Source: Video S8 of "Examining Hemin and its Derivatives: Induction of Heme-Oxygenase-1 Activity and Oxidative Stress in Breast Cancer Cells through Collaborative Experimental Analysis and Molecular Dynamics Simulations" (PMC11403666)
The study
The authors treat cultured MDA-MB-231 human triple-negative breast cancer cells with hemin, a hemin-tyrosine conjugate or a hemin-styrene conjugate, and test migration, heme oxygenase-1, apoptosis markers, mitochondrial function and intracellular reactive oxygen species (ROS).

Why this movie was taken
It is a control for the ROS assay. Cells in a 96-well plate were loaded with 25 µM DCF-DA for 45 min and washed, but given no hemin compound. Green is DCF fluorescence, which reports intracellular ROS; the grey image appears to be transmitted light. The assay used medium without serum or phenol red. Single panel, IncuCyte S3 live-cell imager, one image per hour; the printed clock runs from 0 to 24 h. Field 0.75 x 0.75 mm, scale bar 400 µm.

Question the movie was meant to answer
What does the DCF signal in dye-loaded cells do over a day when no compound is added?

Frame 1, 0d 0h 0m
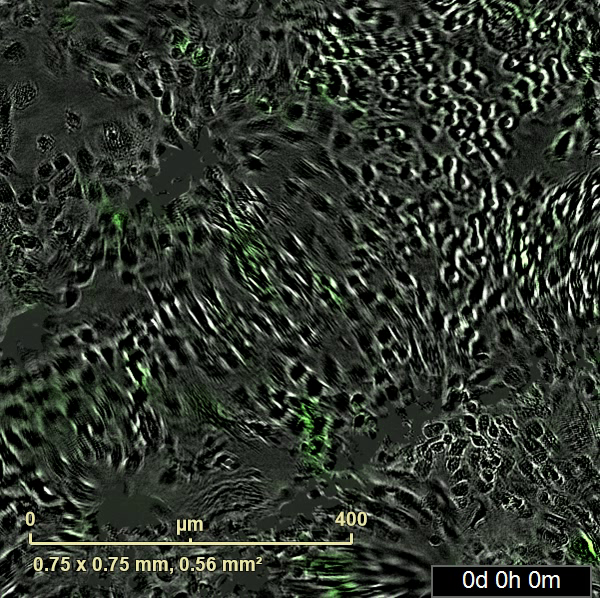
These MDA-MB-231 breast cancer cells are running their ordinary oxidative metabolism, with no hemin compound to push it. In such cells, mitochondrial electron leak and NADPH oxidases generate superoxide and hydrogen peroxide, while superoxide dismutases, peroxiredoxins, catalase and glutathione keep them low. Esterases inside the cells cut DCF-DA to DCFH, which is held back by its charge, and oxidants convert it to fluorescent DCF. That step is irreversible and usually needs iron, heme or peroxidase activity, so DCF records accumulated oxidation, offset by dye leakage, rather than momentary ROS. Hemin could itself catalyse it, which makes this untreated baseline essential. The movie asks how far basal oxidation, and perhaps the stress of serum-free medium, moves the signal over a day.

At the start the cells form a crowded layer interrupted by small, apparently cell-free gaps. Most show little DCF, but scattered groups are brighter. Little oxidised dye may have built up yet, with differences in dye uptake, esterase activity or local cell density making it patchy, but this image cannot establish a low starting level. Cells in one area have clear, closely packed outlines, whereas elsewhere they look streaked or ringed; uneven optics or focus probably contributes, and could also weaken the DCF signal, so neither the dimness nor those shapes are safe evidence about the cells.

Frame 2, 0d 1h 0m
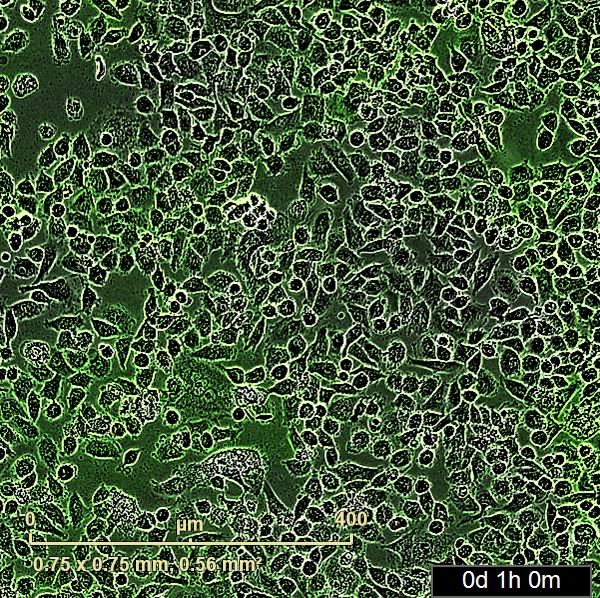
The cells probably carry more oxidised dye after an hour of basal metabolism, but this interval cannot give the size of that rise. DCF signal is now broad, where before it sat in scattered groups; sharper optics and any change in display scaling could exaggerate the difference. The signal is not confined to cells: the cell-free space beside the paired oval cells is also bright, while the space around the isolated rounded cells is much dimmer. Leaked DCF could contribute, but freely dissolved dye should spread across this field within an hour, so such local patches point also to surface-bound dye, out-of-focus light or uneven background.

The population is attached and mixed, with spindle and polygonal cells among rounded ones and a few large granular cells. Rounding could mean mitosis, loose attachment or stress. One correction: several earlier "gaps" now contain cells, so they were probably optical, whereas the two spaces above persist.

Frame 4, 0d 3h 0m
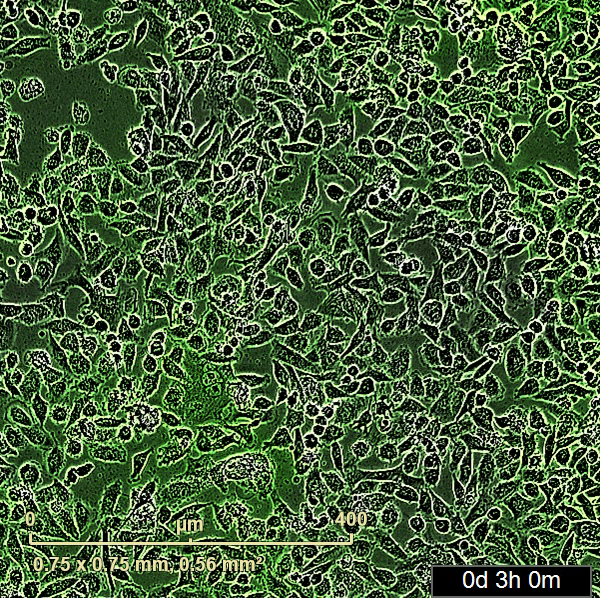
The cells are spreading and crawling, so the untreated population is recovering or maintaining adhesion rather than deteriorating. Across much of the layer, rounded cells give way to flattened polygons and spindles, and the compact clump of refractile cells near the middle is replaced by flatter cells within an hour. Some of that clump may have lifted off instead. So many shape changes are too widespread for mitotic exit alone; probably cells disturbed by loading and washing are rebuilding integrin adhesions and pushing out actin-driven protrusions, which can continue without serum on existing matrix.

DCF rises modestly over these two hours, by roughly an eighth averaged over the field, and every quarter of the field takes part. Continued basal conversion of DCFH already in the cells would do this. The rise is not confined to cells, however: the empty space around the isolated rounded cells brightens by about a fifth, while that beside the former oval pair stays about as bright as before. Leaked DCF or a changing background therefore probably adds to it, and differences between empty spaces persist, so neither dissolved dye alone nor a uniform background explains them. A bright group also emerges at one edge while another fades.

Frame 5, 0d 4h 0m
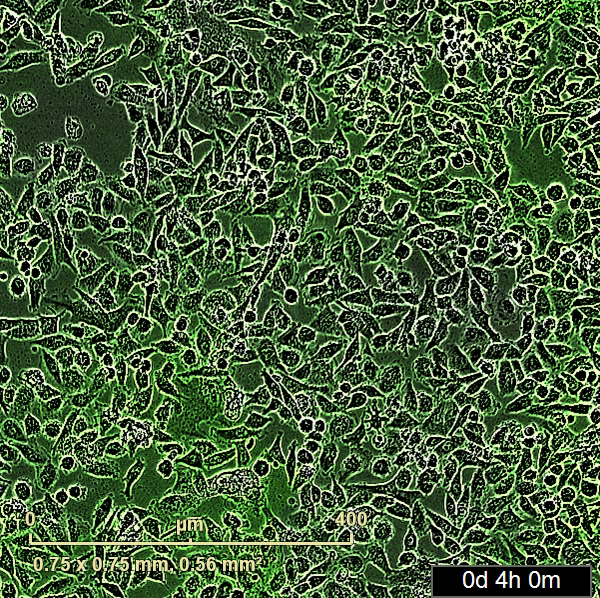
The untreated cells are still moving and probably dividing, so dye loading and serum withdrawal have not halted them by four hours. Beside a small gap, one rounded cell is replaced by a tight pair, as expected if it divided. At the edge of the larger gap nearby, a rounded cell now sits where a tapered one lay, possibly entering mitosis by losing adhesions and stiffening its actin cortex. Cells past the restriction point can finish a cycle without serum, though hourly images cannot prove identity, and detachment or neighbour movement could look similar. Pointed cells project into the larger gap without closing it, and the isolated granular cells stay compact, so the general spreading I described has slowed or was uneven.

DCF again shows no field-wide rise. Signal over the broad, flat granular area persists while the isolated cells' surroundings dim and the larger gap stays bright, so background still limits any reading of basal oxidation.

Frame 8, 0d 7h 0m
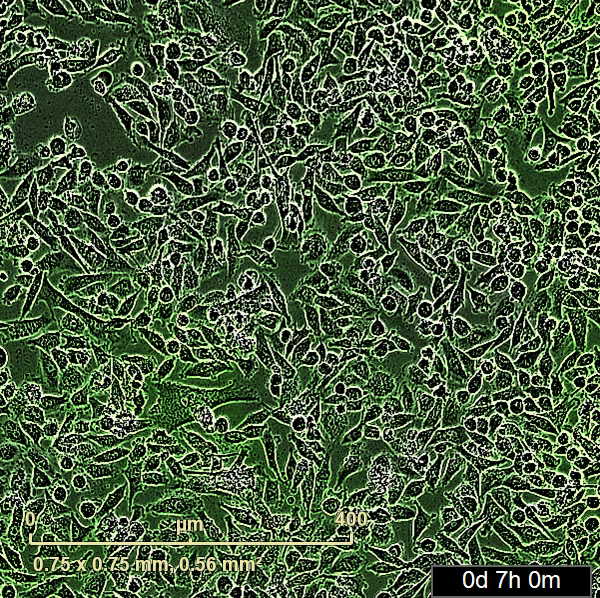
The untreated cells remain motile, and two open spaces are being partly occupied. The largest one, around the isolated granular cells, loses about a quarter of its area as cells push in from its borders. Around the gap that pointed cells entered earlier, neighbours move in from opposite sides, briefly almost bridge it and then leave a narrower opening. This back-and-forth suits MDA-MB-231 cells, known to be mesenchymal and E-cadherin-poor: each probably crawls by its own actin protrusions and adhesion turnover rather than as a joined sheet. The isolated granular cells hardly move, so they may be poorly attached or unhealthy. Rounded cells, single and clustered, now stand out on the partly bridged gap's side of the field; division, weakening adhesion or stress could each explain them.

DCF fades steadily over these three hours, by about a seventh and most clearly in formerly bright regions, including cell-free space, although the broad granular area keeps most of its signal and now has long, pointed margins. Because DCFH oxidation is irreversible, fading does not show falling ROS; dye efflux, bleaching or background change is probably outpacing modest basal oxidation. Efflux can be fast: in cultured hepatocytes about half of loaded DCF is lost within 20 minutes (PMC8147027).

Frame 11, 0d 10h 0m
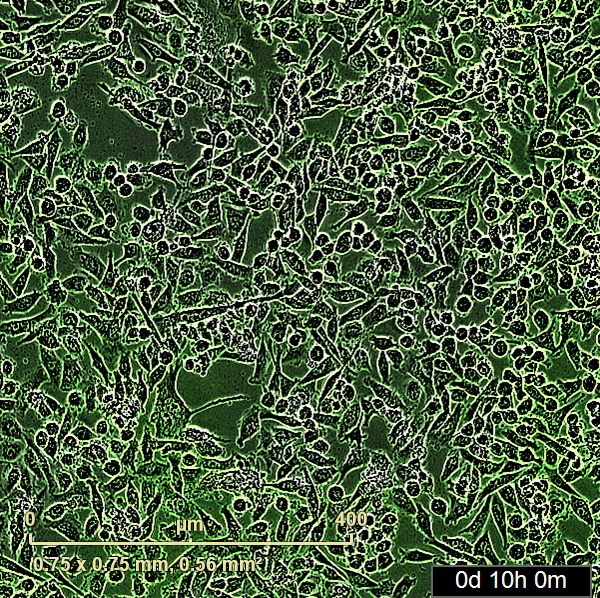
The untreated cells are still remodelling their adhesions, opening space in one place while filling it in another. The broad granular area, probably one or more very flat cells, draws back to one side. Space beside it is already opening at eight hours and reaches about 6,500 µm² by ten, crossed by a thin curved process that may be a retraction fibre or a trailing tail. Actomyosin contraction as adhesions release would explain this, though neighbours moving off could contribute. Meanwhile cells squeeze the gap they almost bridged earlier into a slit, and tapered cells occupy part of the larger gap's margin. Crawling therefore continues without serum, but redistributes cells rather than sealing the layer. Rounded cells also become more common, by roughly a third since seven hours, mostly in the first hour. That reverses the early spreading; weaker adhesion, more cells in mitosis or stress could each cause it, and nothing here reports death.

DCF recovers slightly by eight hours and then stays nearly level, so the earlier fading was not a steady loss. Signal around the retracting area peaks at eight hours and then fades to well below its seven-hour level by ten, while one side and its lower corner gain a little. The newly exposed space is as bright as the cells around it, so background or leaked dye probably contributes to that area's signal.

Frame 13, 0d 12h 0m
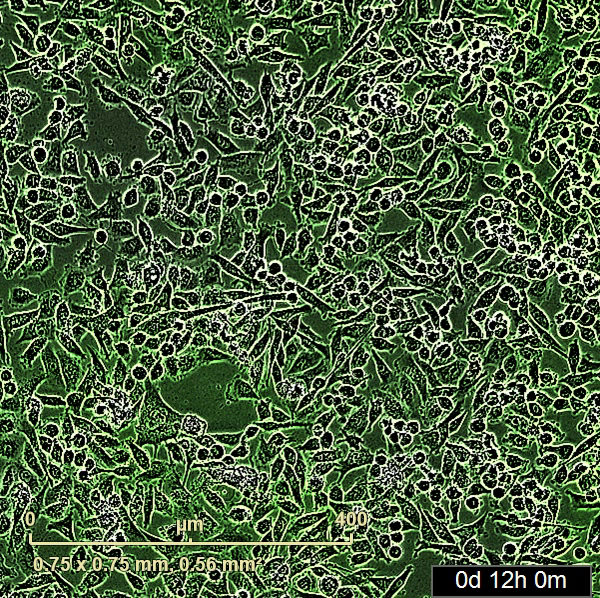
The untreated cells are still crawling, but on one side of the field more of them are now rounded and grouped. There, around a small gap, spindle cells give way within an hour to rounded cells, and by twelve hours these form a chain and a tight, granular clump. The clump lasts from eleven to twelve hours, so this group is less fleeting than those I described earlier. Weakened adhesion in serum-free medium, crowding or division could each produce it; apoptosis is possible, but nothing here reports it.

The broad granular cell keeps a smooth, inward-curving margin beside its gap, as cortical tension between anchored points would give. The thin process is gone by eleven hours, so it was a temporary tail or fibre, and by twelve hours a cell projects in from the opposite side. Cells also crowd into the largest gap's lower margin.

DCF dims near the granular cell, then returns there and in the adjacent empty space, so background still limits the reading and no sustained oxidative rise appears.

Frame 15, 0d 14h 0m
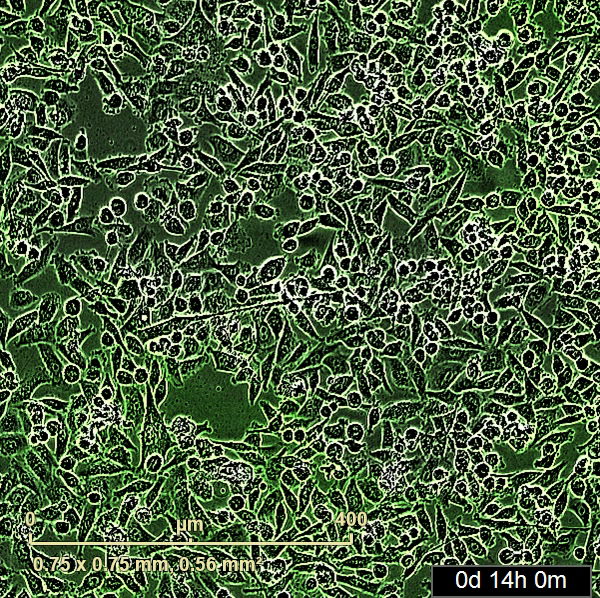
The untreated cells are still crawling as individuals at fourteen hours. At the gap beside the broad granular cell, the cell that projected in at twelve hours seems to break from the margin: a lone spindle lies in the open at thirteen hours and is gone by fourteen. It probably rejoined a neighbour, though detachment would look the same. The granular cell itself narrows, and the smooth arc at its edge gives way to a ragged border, so the tension that I inferred there has probably relaxed or been redistributed. Near the centre, a straight strand roughly 200 µm long holds its line through all three hours. It is not new: a long spindle process has lain along almost the same line since about eight hours, so it is probably a tail whose adhesions release slowly, although a bridge between cells or a fibre would look alike.

The tight granular clump loosens, with its refractile area roughly halving and spindles appearing around it, which favours reversible crowding or weak adhesion over progressive death, although some cells may have floated off.

DCF shows no sustained field-wide rise. Empty spaces still match or exceed the brightness of their surroundings, so regional background continues to mask modest basal oxidation.

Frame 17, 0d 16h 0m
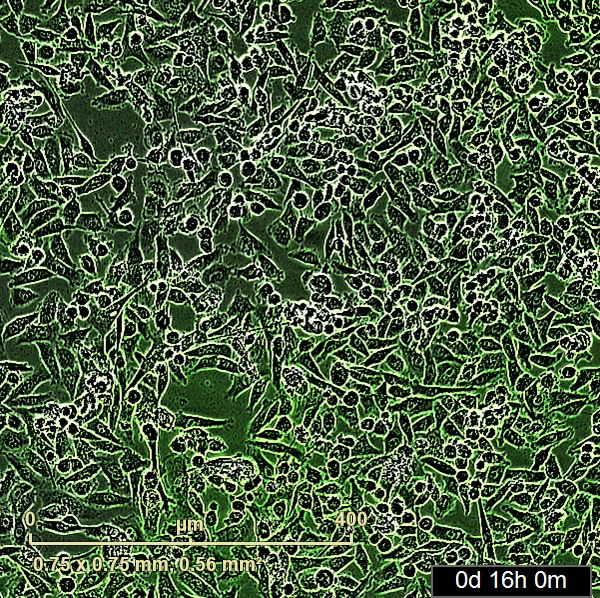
The untreated cells keep crawling at sixteen hours and continue to trade open space rather than seal the layer. At the largest gap, a tapered cell pushes in from the lower margin by fifteen hours and lies across the opening at sixteen, as expected of a cell polarising and extending actin protrusions into free substrate. On the opposite side of the field, spreading cells narrow two smaller gaps. Near the centre, though, space opens beside a tightening refractile clump, so contraction or departure of neighbours offsets the filling.

The long strand persists at fifteen hours and is fainter and more broken at sixteen, which fits a slowly released tail. Another rounded cluster lasts throughout, so clumping is not always quickly reversed; weak adhesion, division or early death remain possible.

DCF shifts between regions while the field average hardly changes: it falls by about a quarter in one lower corner and rises by about a seventh in the opposite lower quarter, and the largest empty gap stays bright. Gains and losses that cancel and include empty space fit shifting background, and perhaps local dye loss, better than a ROS change.

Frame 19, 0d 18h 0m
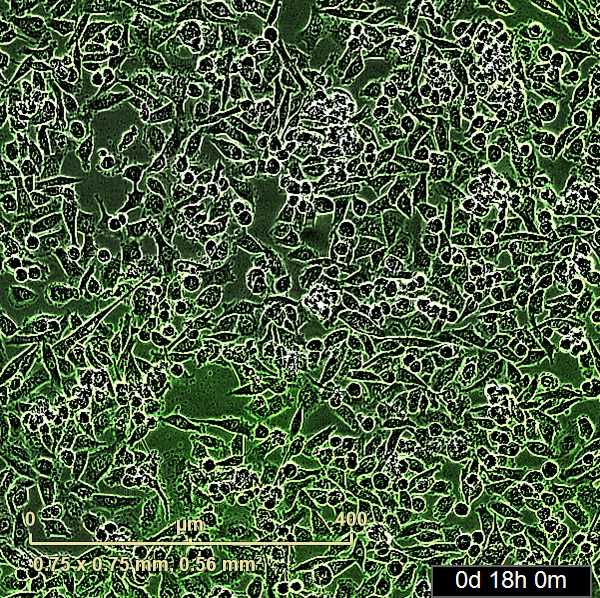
The untreated cells are increasingly gathering into compact multicellular clumps while others keep crawling. A refractile cluster in the upper middle grows over the two hours, another toward one side tightens from a loose group into a ball, and the central clump rounds up. MDA-MB-231 cells make few E-cadherin junctions, so weakening grip on the substrate, crowding and cells piling onto neighbours are likelier than firm cell-cell adhesion. Serum-free stress or early death could contribute, and the persistence of several clumps makes the reversible loosening I stressed at fourteen hours less general.

At the largest gap, stretched spindle cells form a bridge by eighteen hours, but departing cells open new space beneath it, so filling again trades against opening. Small cells sit isolated in an upper gap, perhaps dispersing or poorly attached. The central strand can no longer be traced, but a second straight process appears at eighteen hours nearer the edge of the field, at a steeper angle, probably another stretched tail.

DCF dims slightly around the upper-middle cluster, and strengthens by about a tenth around and within the largest gap. Clumping therefore brings no matching rise, though background and dye loss could hide basal oxidation.

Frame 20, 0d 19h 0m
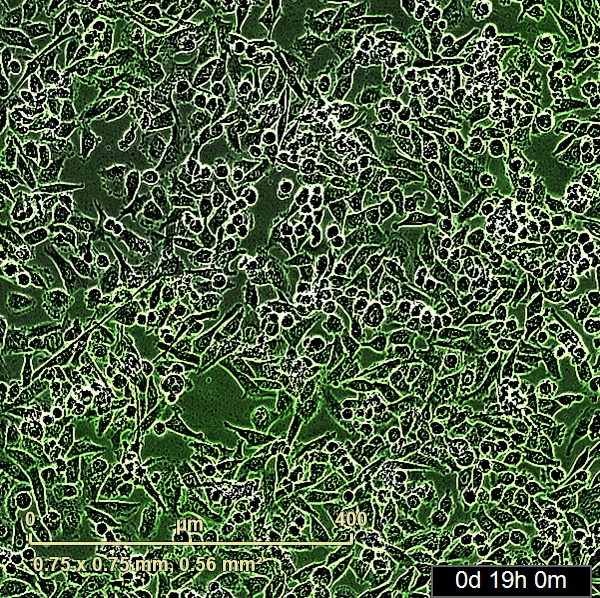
The untreated cells are exchanging places among clumps rather than steadily gathering into them, so my 18-hour picture of increasing compaction was too general. The central ball loosens into a less compact group and the upper-middle cluster becomes flatter and more diffuse, while the cluster toward one side gains rounded cells around its granular core. Weak, reversible attachment would allow this exchange; division or early death within the growing cluster remains possible.

The spindle bridge across the largest gap has parted, leaving tapered cells near opposite sides. Tension probably exceeded the grip of these individually crawling cells, though one may simply have released and moved away. A second gap near the growing cluster widens as its neighbours shift. The straight process that appeared at eighteen hours keeps its line, so its anchors have held for an hour; it lies well away from the central strand seen earlier and is probably a different structure.

DCF looks more even across the field, weaker around the largest gap and stronger on the clumped side. The widening empty space there is also bright, so background or leaked dye is likelier than a new oxidative burst.

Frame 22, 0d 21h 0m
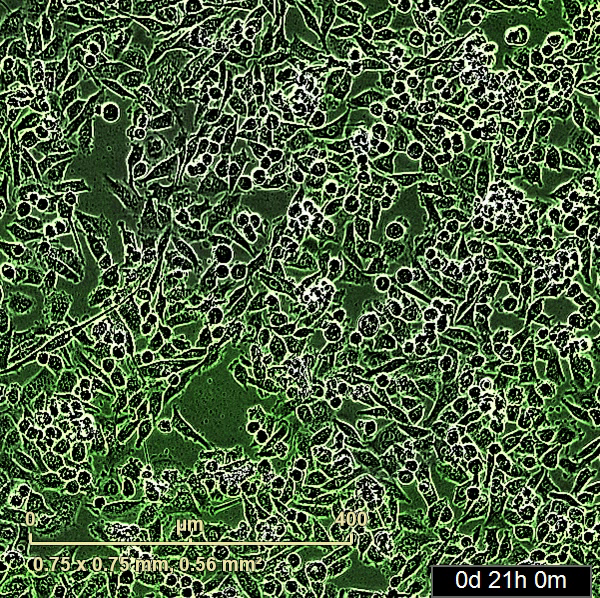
The untreated cells now hold some clumps together while pulling away from others, and open substrate is left between them. The granular ball toward one side lasts all three hours and looks tighter, though no larger, by 21 hours, and a loose lower group on the opposite side becomes a broad mound of rounded cells. The upper-middle aggregate meanwhile shrinks and shifts. My 19-hour emphasis on exchange therefore understated how durable some clumps are. Weak substrate grip in serum-free medium probably favours piling up; division or early death could add rounded cells.

Several small gaps appear around the persistent ball, one holding a lone rounded cell. At the largest gap, which is wider than at 19 hours, one tapered cell leaves but another stays stretched across the lower part, walling off a smaller space, and the upper margin straightens along stretched cells, suggesting contractile tension. The straight process near the edge of the field keeps almost the same line, so its anchors have held for three hours.

DCF shows no surge with clumping. It fades somewhat on the clumped side, while the largest gap stays bright without cells, so background still limits the ROS reading.

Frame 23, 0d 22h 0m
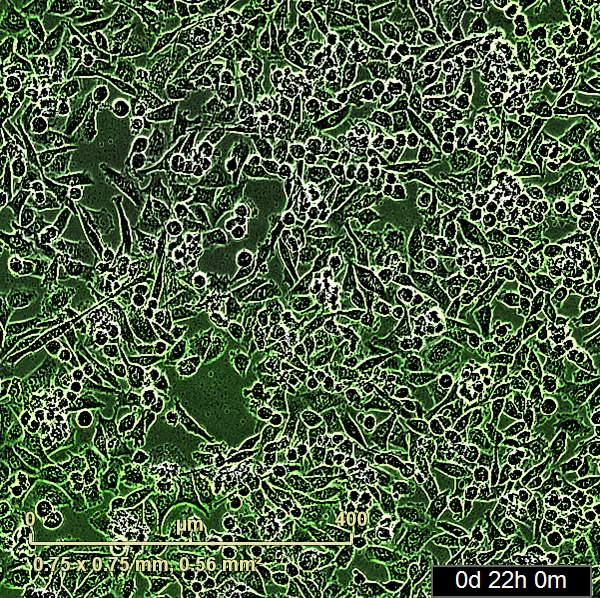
The untreated cells are piling up further at 22 hours, and neighbouring substrate clears as they do. The persistent granular ball gains a rim of rounded cells, and a loose row of rounded cells below it is replaced by a compact refractile clump. Weak substrate grip probably still drives this, though division or early death could add rounded cells. The broad mound on the opposite side shrinks to a tighter core, with a rounded cell apart from it, so clumps also shed or rearrange cells.

Near the centre, cells withdraw and a small space becomes a large one holding a few rounded cells. At the largest gap, broad cells with ragged edges replace the taut upper margin, suggesting that tension has given way to lamellar spreading. Flat cells also narrow the gap that held the lone rounded cell, so adhesion and protrusion still work.

DCF shows no surge. The newly cleared central space is dimmer than the equally empty largest gap, which again points to regional background rather than cellular ROS.

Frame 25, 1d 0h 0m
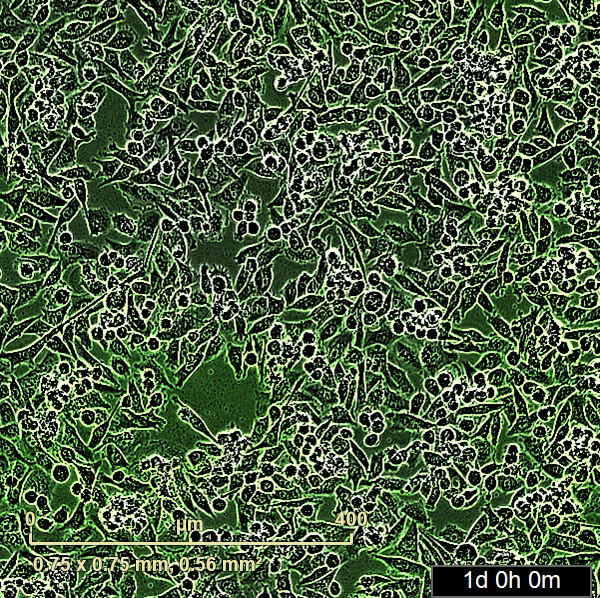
The untreated cells end the day still adhering and crawling, and they begin to retake the central space that opened at 22 hours. It is still as wide at 23 hours, with a curved row of rounded cells inside; by 24 flat and tapered cells break it into smaller patches, and the rounded cells form a tight group of four or five, by division or by gathering. The largest gap also loses about a fifth of its area in the last hour. New small openings appear lower in the layer, so the layer still does not seal. The granular ball looks looser and a ring-shaped clump draws out into a chain, although another clump gains a rim of rounded cells; my 22-hour picture of further piling up was therefore too one-directional. The spindle that has stretched across part of the largest gap since about 20 hours is still there, so its anchors hold for hours.

DCF ends patchy, without a surge. The empty largest gap remains bright, so the control shows no sustained oxidative rise over the day, but background, dye loss and possible bleaching prevent it from proving that ROS stayed constant.

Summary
Untreated MDA-MB-231 cells make oxidants through basal metabolism, while antioxidant enzymes restrain them. Intracellular DCFH records oxidation by irreversibly becoming DCF, offset by leakage and bleaching. At 0 h DCF is dim and patchy, but the cells are optically distorted; by 1 h signal is broad. It rises by roughly an eighth to a small peak at 3 h, falls to a low at 7 h, and then stays nearly level, ending within about 5% of its 1 h value.

The cells remain adherent and motile without serum. They spread by 3 h, and a probable division appears at 4 h. Individual crawling, presumably driven by actin protrusion and adhesion turnover, fills some gaps and opens others. The largest early space shrinks to about a third between 4 and 24 h. A new one opens from 8 to 10 h, where a broad granular cell or group had lain, becomes the largest, and persists to 24 h despite temporary bridging. From about 8 h the early spreading reverses: rounded cells become roughly twice as common by 24 h as at 3-4 h, and clumps of them loosen and reform. Weakened substrate grip, proliferation or early death could contribute; the movie cannot separate them.

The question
Largely yes for the signal, not for ROS itself. Without hemin, DCF makes a small early rise and fall and then a plateau, with no sustained increase between 1 and 24 h. In the study's movie of cells given 8 µM of the hemin-styrene conjugate, the same measure climbs by about four-fifths over that time, so the flat control is informative. Compare 3, 7, 14 and 24 h: signal stays patchy, and the increase in clumps brings no matching DCF rise. The jump from 0 to 1 h may include real dye oxidation, but the optical change prevents its measurement. Empty gaps are about as bright as nearby cells even at the same transmitted-light level, clearly at 14 and 24 h, so much of the signal may be background or leaked dye. The merged image also hides DCF over the darkest cell bodies, so unmerged fluorescence would be needed to compare cells with gaps properly. Modest oxidation balanced by dye loss could be hidden; constant ROS is not established.

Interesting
First, rounded cells and clumps increase from about 8 h. I am confident of the increase but not its cause. Two other wells of the same assay show a similar increase, one with flat DCF and one with rising DCF, so it probably does not depend on the DCF level. Serum deprivation may weaken adhesion, or crowding, division or death may add cells. Compare serum-containing and dye-free wells, track cells with a nuclear label, and add caspase and membrane-integrity reporters.

Second, a thin straight process roughly 200 µm long crosses the centre from about 8 to 15 h and is lost by about 17 h; another, steeper and well to one side, appears at 18 h and lasts to 24 h. They are probably two separate structures. Each could be a stretched tail, an intercellular bridge or an extracellular fibre, and I am unsure which. Membrane, actin and tubulin labels with imaging every few minutes would distinguish these.

Third, the very broad granular area at 4 h is largely replaced by empty substrate by 14 h. It may have been a polyploid or senescent giant cell that retracted, or several flat cells; confidence is low. DNA staining, a membrane label and senescence-associated β-galactosidase would test this.

